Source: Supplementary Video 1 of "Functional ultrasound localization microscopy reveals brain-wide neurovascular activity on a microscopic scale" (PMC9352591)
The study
The authors inject gas microbubbles continuously into the blood of anaesthetised Sprague-Dawley rats, localise and track them with ultrafast ultrasound through a craniotomy, and test whether blood flow can be followed over time at microscopic scale during sensory stimulation.

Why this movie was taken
It displays the whisker experiment. It is a computer-generated rendering of measured bubble flux and velocity, not raw ultrasound. Data from 20 repeats of a 70 s pattern (30 s rest, 30 s whisker brushing at 10 Hz, 10 s rest) are summed; the 70 one-second steps are interpolated to 420 frames. Moving particles follow the measured velocity; their number and brightness scale with flux (0 to 1 bubbles per pixel per second, labelled 'Flux increase'). Red-yellow is downward flow, blue-cyan upward. It opens on a coronal brain slice (scale bar 1 mm) and ends, fading out, on a close-up labelled right S1BF barrel field cortex (250 µm). The printed clock may restart between views.

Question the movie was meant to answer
Does microbubble flux in brain vessels change during the whisker stimulation pattern, and if so where and when?

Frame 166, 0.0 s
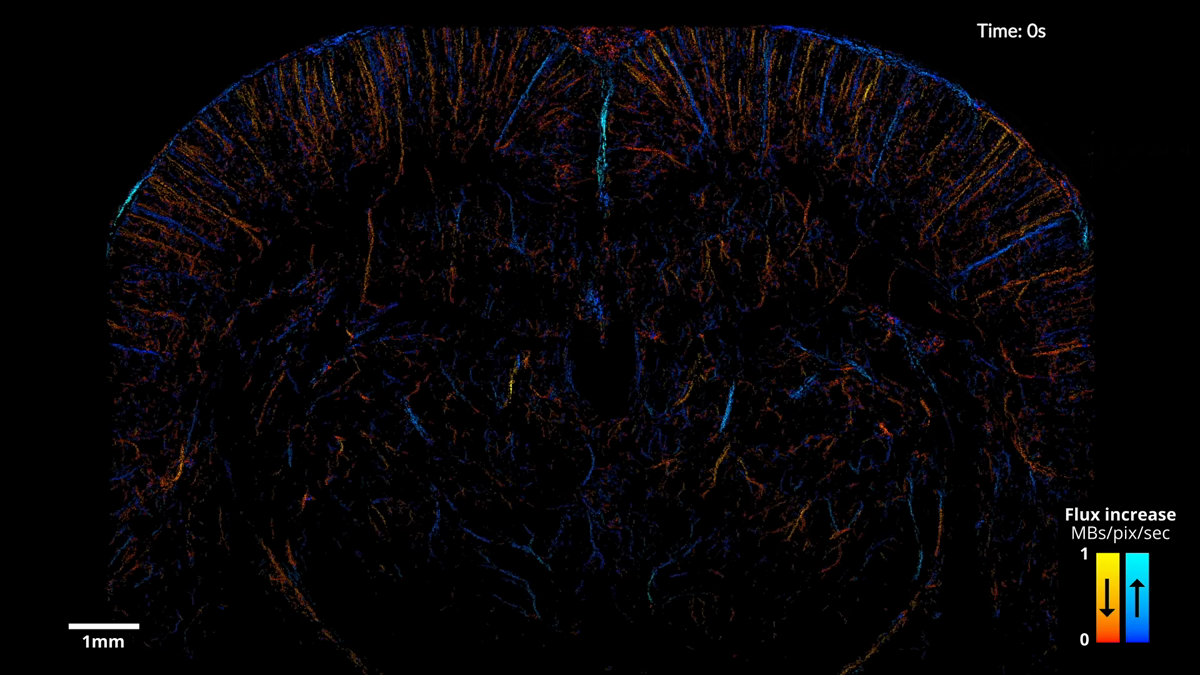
The brain's blood supply is carrying microbubbles through a coronal slice at rest. The bubbles stay inside vessels and travel with the red cells, so their flux reports local blood delivery. In cortex, pial arteries feed penetrating arterioles that dive inward, capillaries exchange oxygen and glucose, and venules return blood to the surface. The comb of alternating inward and outward streams across both hemispheres shows this arrangement. The strong upward stream in the midline fissure is probably a vein draining toward the dorsal sinus. Below cortex, vessels run in many directions and some arteries ascend from the brain's base, so direction alone cannot separate arteries from veins. The vessel-free midline oval is probably a ventricle.

Whisker signals are known to cross in the brainstem and relay through the thalamus (VPM) to the opposite barrel cortex. There, active neurons, interneurons and astrocytes relax arteriolar smooth muscle and probably pericytes, raising local flow. Brushing therefore tests which vessels respond, and when.

The clock reads 0 s, within the first rest period. Most vessels carry low flux, a few large ones carry more, and neither barrel region stands out from its counterpart. This is the baseline, and a bright vessel here indicates high resting flux, not activation.

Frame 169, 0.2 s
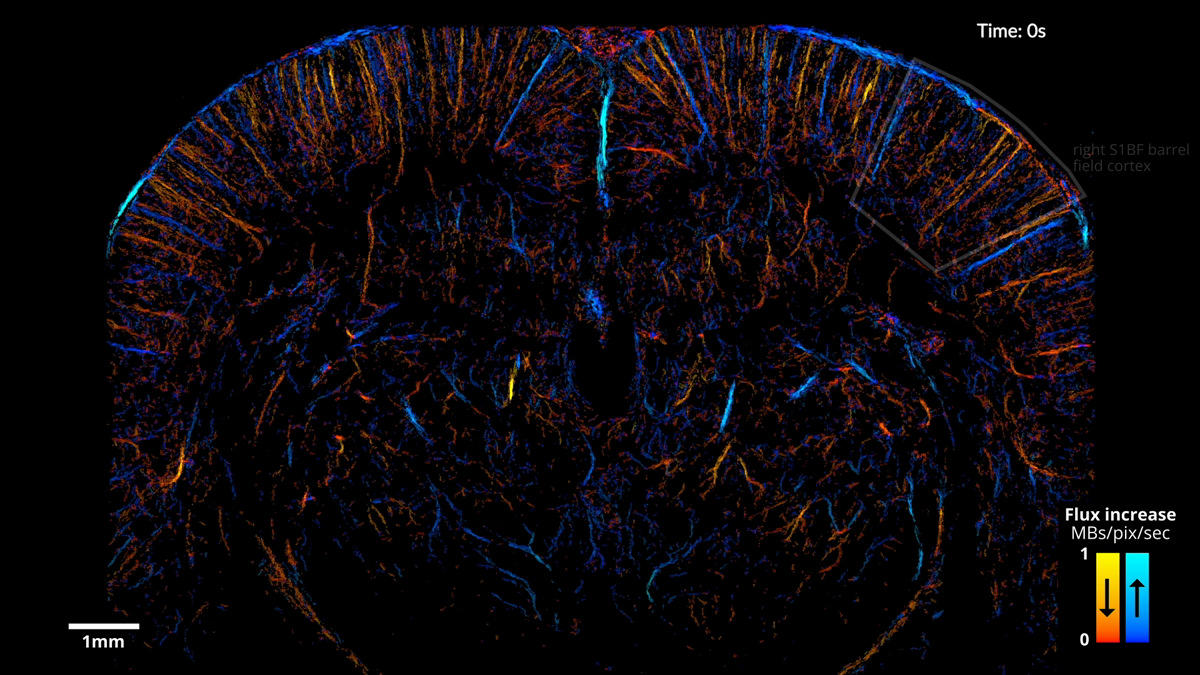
The brain is still at rest, and its flow has not demonstrably changed. The streams brighten together in both hemispheres, the midline vein and deep nuclei while the clock stays at 0 s, so this is the rendering fading in. Neurovascular dilation would favour the whisker pathway and take roughly a second or more to build. My earlier statement that most vessels carry low flux came from this dimmed opening, so the present frame is the better baseline.

The region now outlined, the right barrel field, would receive touch from the left whiskers. Its vessels span the cortical depth: a surface stream, probably a pial artery, overlies several strong inward streams that are probably penetrating arterioles, with outward streams, probably venules, between them and two large ones near its borders. This gives the region both a supply and a drainage side on which a response could appear. Similar resting flow in neighbouring cortex shows no selective activation yet.

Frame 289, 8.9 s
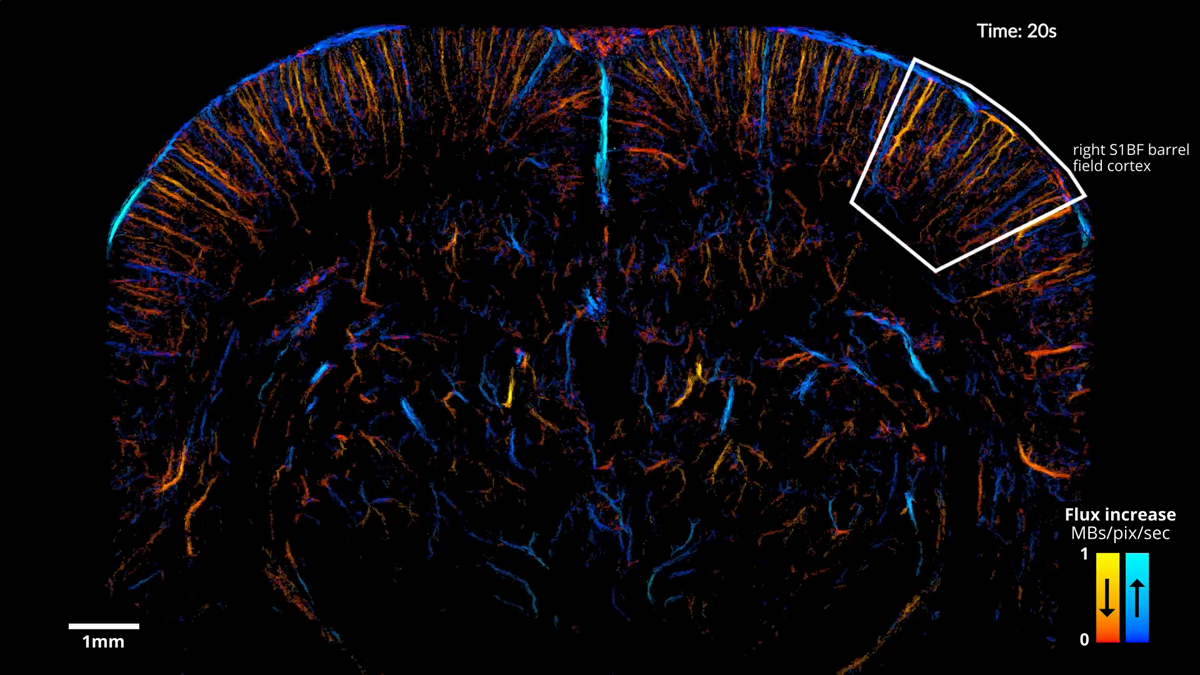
The brain remains in the rest period, with the clock now at 20 s, and its blood supply shows no sustained, region-specific change. The midline vein and several large deep vessels carry bubbles throughout, while smaller cortical vessels wax and wane. Inside the right barrel field, several penetrating arterioles carry more flux near 10 s, fall back by 17 s, then partly strengthen again. An ascending stream in cortex nearer the midline, probably a venule, also peaks and fades by 14 s.

This variability probably reflects mostly the chance passage of few bubbles through each small vessel. Flux in any one vessel stays alike for about five seconds and is then unrelated, in both hemispheres, as a moving average of that length would produce, so slow swings need not mean changing vessel tone. Spontaneous arteriolar tone changes, known at around 0.1 Hz, could contribute, but summing 20 repeats should dilute rhythms not locked to the pattern. The outward streams I called large near the barrel-field borders have weakened, so they are not steady landmarks. A whisker response must therefore exceed this resting fluctuation and persist across many barrel-field vessels.

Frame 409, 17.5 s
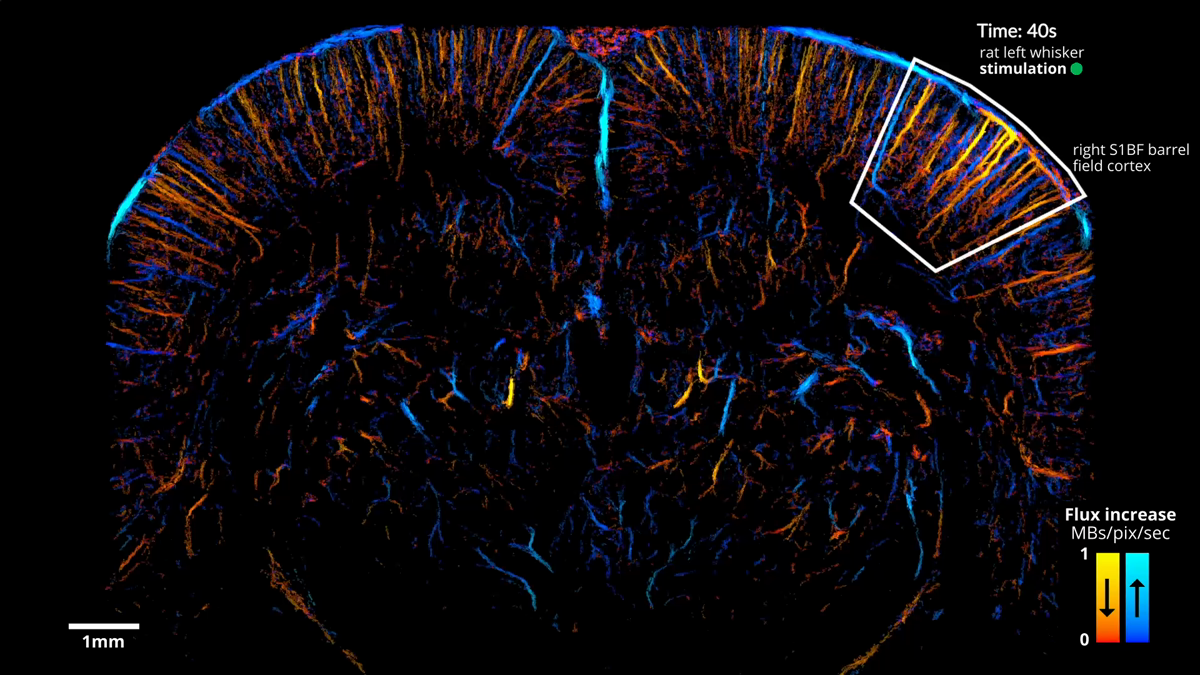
The whisker stimulus has recruited extra blood flow to the right barrel cortex. Its penetrating arterioles creep above their earlier resting peaks from about 26 s, strengthen most steeply around and just after 30 s, and by 34 s carry nearly twice the resting signal, which persists to 40 s with a concentration in a central group. The left barrel region gains only about a tenth, briefly, and the deep vessels as a whole show no matching rise, arguing against a body-wide pressure change or a surge of bubbles.

Active barrel neurons and neighbouring cells probably relaxed arteriolar smooth muscle, lowering resistance so more blood enters each column. The creep before the stimulation mark is not anticipation: each moment pools about five seconds of bubble counts, so the onset cannot be timed more finely. Outward streams between the arterioles also nearly double by 34 s, as expected if venules carry the added inflow away. The surface vessel leading toward the midline gains about half as much again while its left counterpart does not, so the outflow probably continues there. The ascending stream at the medial border was already strong at 24 s, so it is weaker evidence.

I called the surface stream a pial artery, but its upward-flowing part appears to join that ascending vessel and is probably a vein; the inward-directed lateral part is the likelier arterial feeder.

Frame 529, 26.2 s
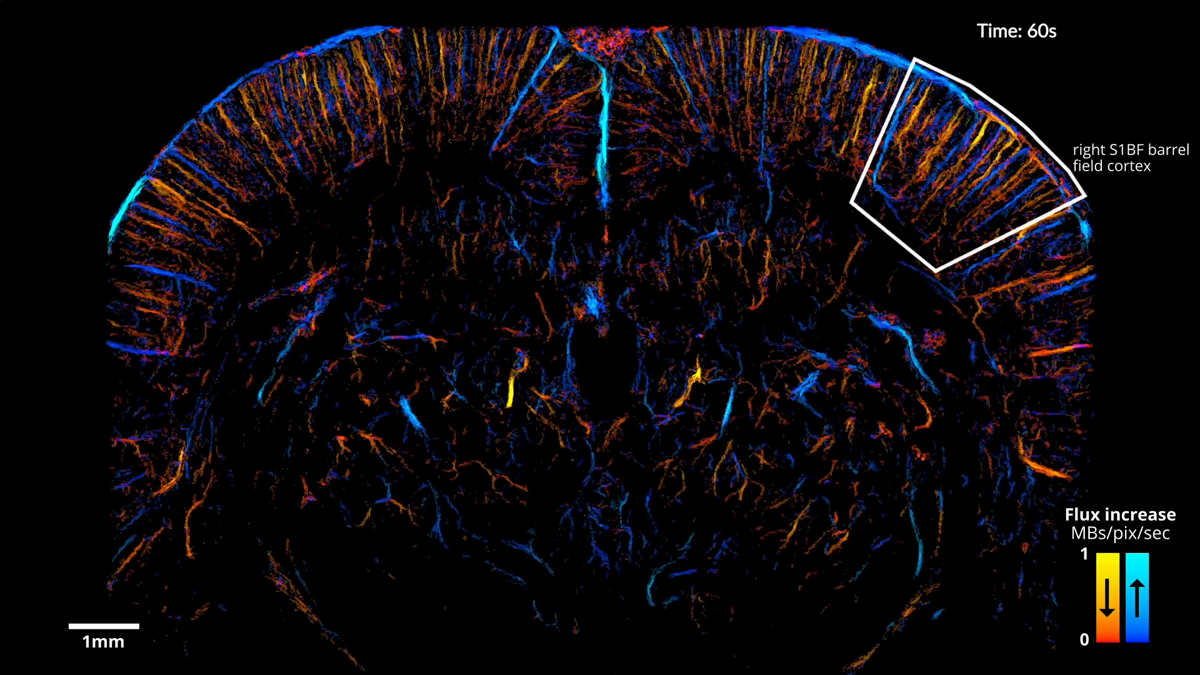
The right barrel cortex holds its extra blood supply through most of the brushing, then loses much of it by the end. Its central penetrating arterioles still carry high flux at 50 s, while the set of strongly perfused ones narrows by 54 to 57 s. By 60 s, with the stimulation mark gone, about half of the field's arteriolar gain has been lost and only a few central segments remain strong.

Arteriolar smooth muscle is probably regaining tone as the dilating drive from active neurons weakens. The decline from 54 s resembles the creep before onset, so pooling of about five seconds probably explains much of it; adaptation of barrel neurons to repeated 10 Hz touch may add some. The midline vein and large deep vessels keep their flow, so a general loss of bubbles is unlikely to explain the fall. The ascending vessel at the medial border stays clearly filled at 60 s. Venous drainage could lag behind arterial inflow, but its strong resting flow makes this uncertain.

Deep on the right, where the VPM thalamus should lie, vessels carry about 1.7 times their resting signal through brushing and are near rest again by 60 s, while the mirror region on the left gains much less and does not fall back. The thalamic relay therefore probably receives extra blood too.

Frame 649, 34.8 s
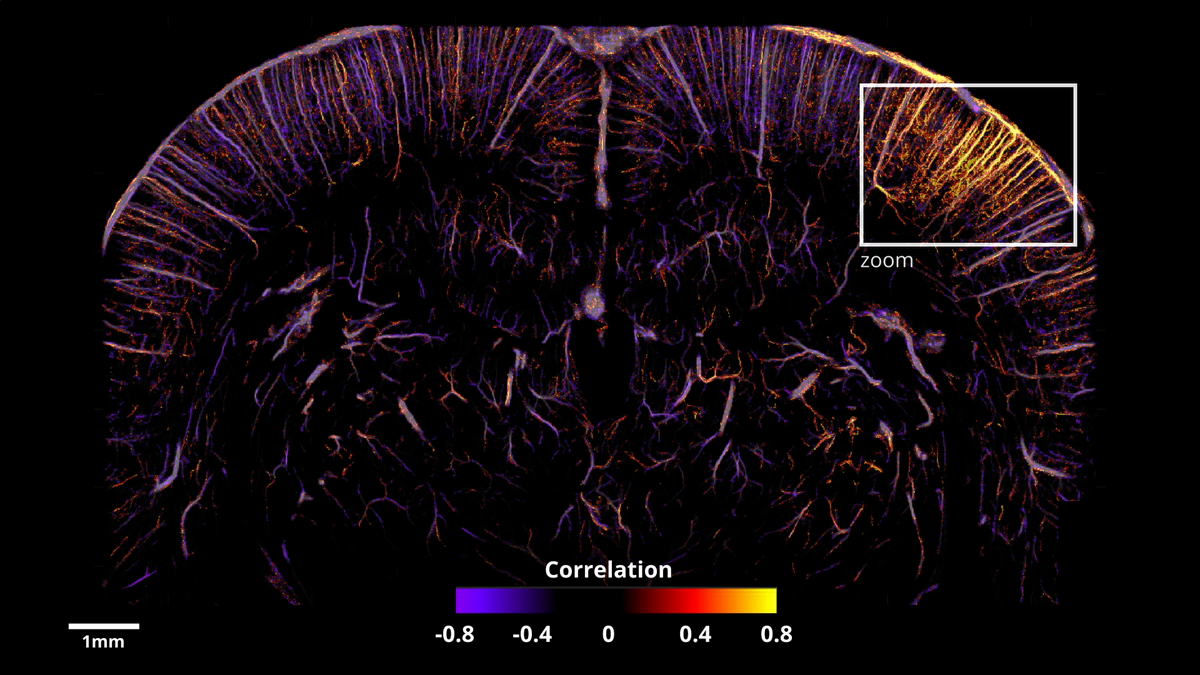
The barrel cortex returns to resting flow: by about 63 s, before this view begins to fade, both its arteriolar and its outward signals lie within their resting range, as expected once neurons stop driving arteriolar relaxation.

A static correlation map then replaces the moving blood, presumably comparing each vessel's flux with the brushing pattern; it reports shared timing, not size of increase. Right barrel-field vessels reach about 0.8 through much of the cortical depth, including fine vessels between the main trunks, while left barrel cortex shows no such cluster. The surface vessel is also strongly correlated medially beyond the field, where its flux rose during brushing, consistent with a pial vein collecting the extra outflow.

A smaller, patchier cluster lies deep on the right, over the region whose flux rose during brushing. It is probably VPM, the thalamic relay for the left whiskers; in rats, whisker stimulation is known to raise the fMRI signal there (PMC9075615). The weak negative values scattered elsewhere could be drift or noise rather than diverted blood.

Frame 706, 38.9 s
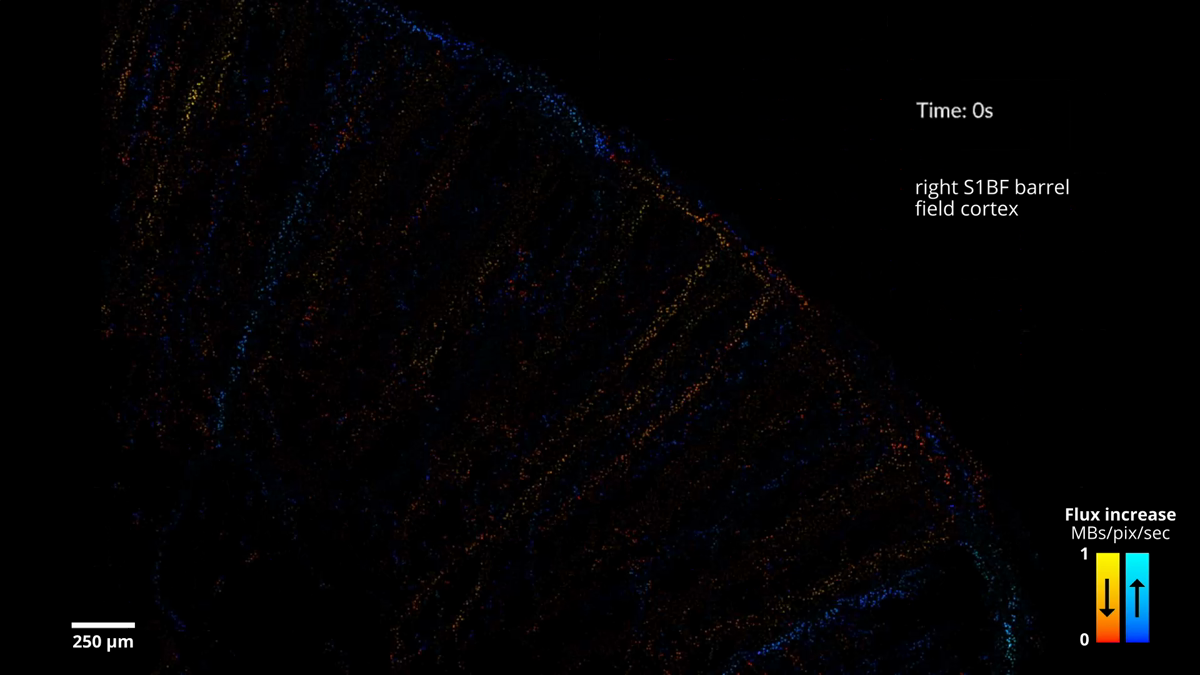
The barrel field is shown again at rest, with the clock back at 0 s, so the same recording is replayed rather than the blood supply changing. The close-up is still dim, probably fading in, so its low flux cannot be read as recovery.

The resting streams clarify the plumbing. Two strong penetrating arterioles appear to branch from the inward-directed lateral surface vessel, supporting its role as arterial feeder. Medially, surface blood flows the opposite way, toward the midline, as a draining vein would carry it, but a shared branching artery is not excluded. The unchanged correlation map shows a weakly correlated segment where these flows part, so outflow from the field into the correlated medial vessel is less certain than I implied.

At the deep root of the ascending medial vessel, fine branches correlate strongly while its trunk is weaker. It probably drains both active and inactive tissue. An outward stream at the lateral border appears to lie among weakly correlated vessels, suggesting the response ends there.

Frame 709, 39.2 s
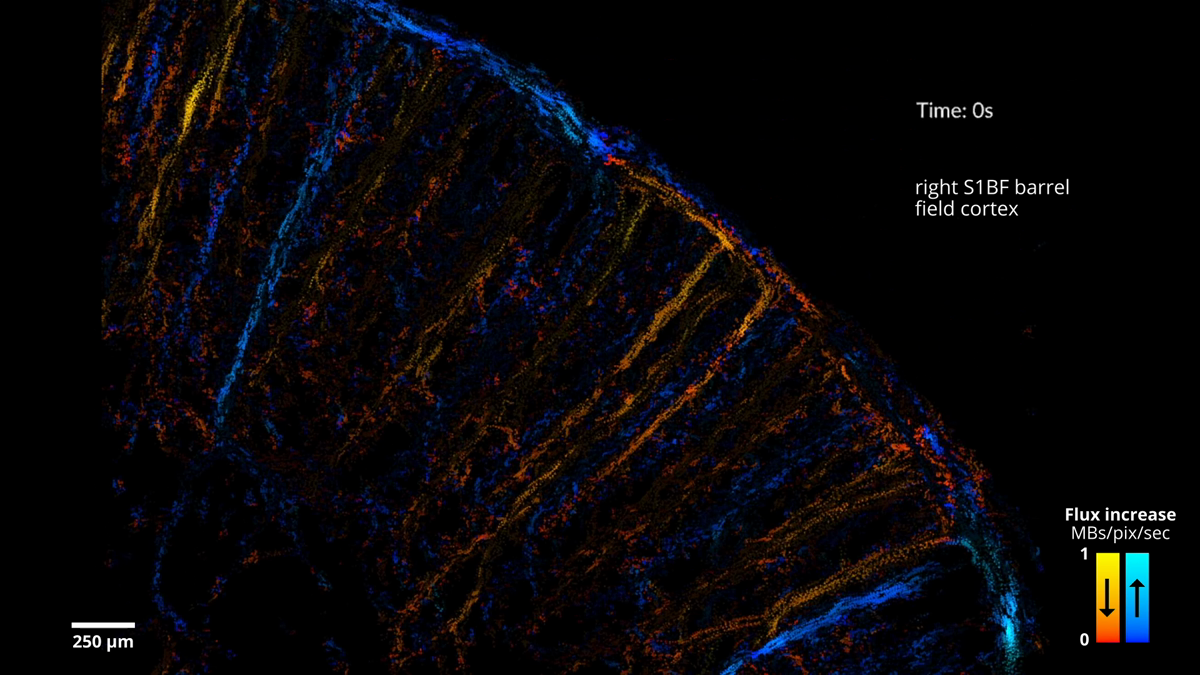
The barrel cortex is still at rest, and its blood supply has not changed: all vessels brighten together within about 0.3 s while the clock stays at 0 s, so the rendering is fading in. This fuller view is the close-up baseline, showing substantial flux in a few penetrating arterioles before any brushing.

The clearer streams refine the supply routes. The surface feeder gives off one penetrating arteriole, then bends inward as a second. At the far lateral edge, a strong ascending surface vessel appears to curve into another inward stream; it is probably a pial artery, perhaps a middle cerebral branch, since those are known to climb this side of the cortex.

A thin counterflowing strand over the feeder leads toward the medial surface vessel, and a short ascending stream seems to join where the flows part. Both favour the medial vessel being a draining vein, though overlap within the slice thickness could mimic these connections.

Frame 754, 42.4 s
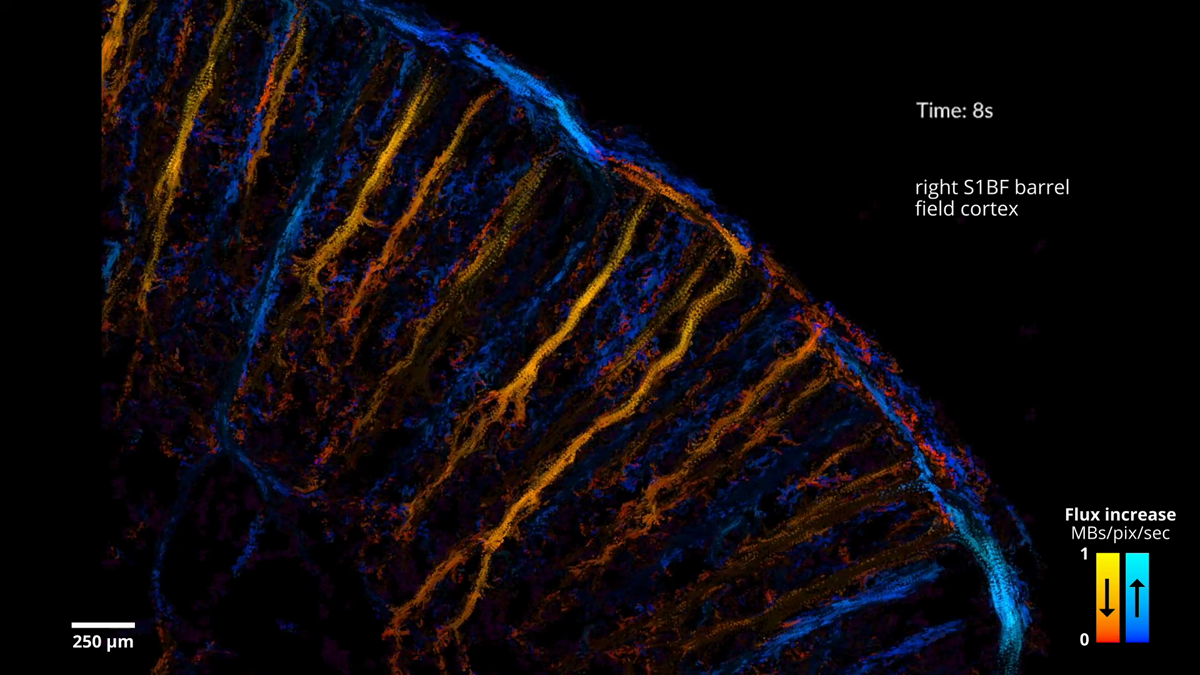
The barrel cortex is still at rest, yet its resting blood supply shifts between neighbouring vessels. By 8 s several penetrating arterioles, including two just lateral to the ascending medial vessel, have strengthened along much of their length over several seconds. Meanwhile that medial vessel and some inward and outward streams near the lateral border weaken, and another outward stream rises and fades. This mixed pattern argues against a field-wide rise. Sparse bubble passage remains the likeliest cause: because each moment pools about five seconds of counts, even chance passages look gradual, so the slow pace is not evidence of changing muscle tone, although local tone changes cannot be excluded. The replay does not test the earlier fluctuation independently.

The surface feeder supplies at least three inward streams, not the two I described. One forks roughly 0.9 mm deep, spreading arterial blood into deeper cortex. By contrast, two deep upward streams converge at the root of the medial vessel, as tributaries do, strengthening its identity as a venule.

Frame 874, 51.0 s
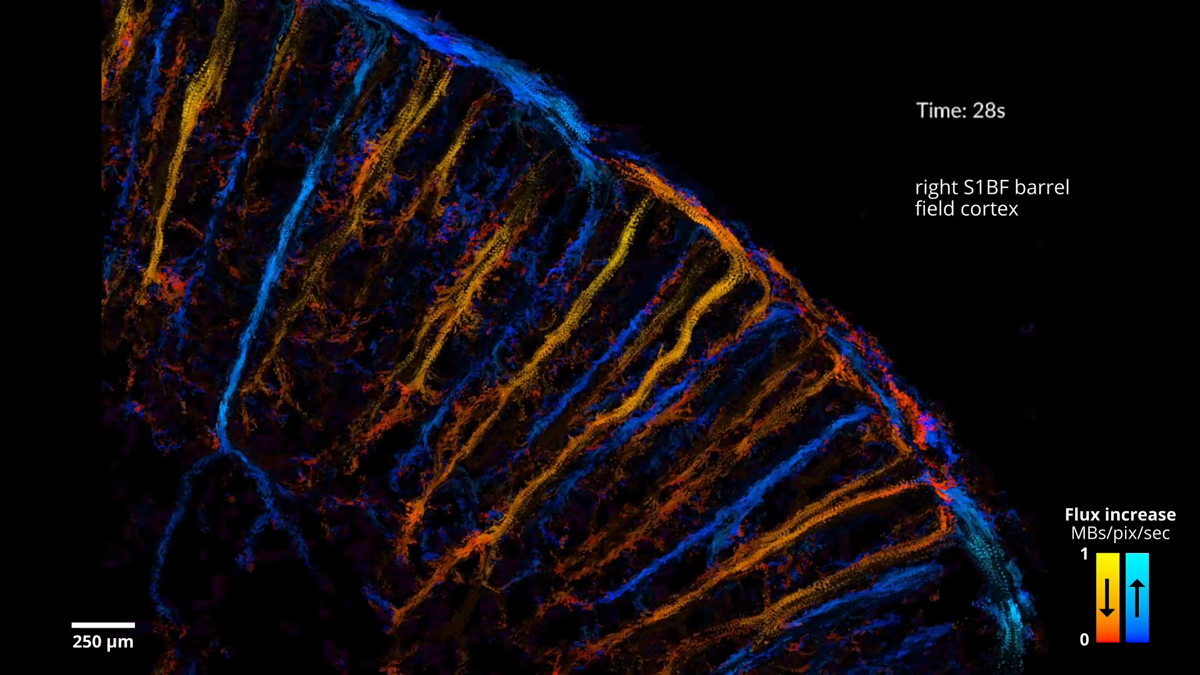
The barrel cortex remains at rest, with its flow redistributing among vessels rather than rising as a whole. The surface feeder and its penetrating arterioles are strong around 8 to 11 s and have weakened by 16 s, but they recover separately: the feeder is full again by 20 to 24 s, while its most medial arteriole stays low until about 25 s and rises only from 26 s. Connected vessels recovering apart favour sparse bubbles or branch-level changes over a single change in feeder tone. The feeder's recovery precedes brushing, so it cannot be a whisker response; the arteriole's later rise is close enough to 30 s for the five-second pooling to have brought in some of the response.

An arteriole lateral to the ascending medial venule peaks near 21 s, then fades as that venule strengthens by 24 s. Capillary transit is typically about a second, so this lag probably reflects chance or drainage from other territories. A short ascending stream now curves clearly into the medial surface vessel, strengthening its venous identity; the study's companion movie traces this stream as a venule output and the neighbouring feeder branch as an arterial input.

Near the lateral border, descending surface flow turns by 21 s into an inward stream that the ascending surface vessel appeared to feed near the start. This arteriole may therefore be supplied from both sides, as where two pial arterial territories meet.

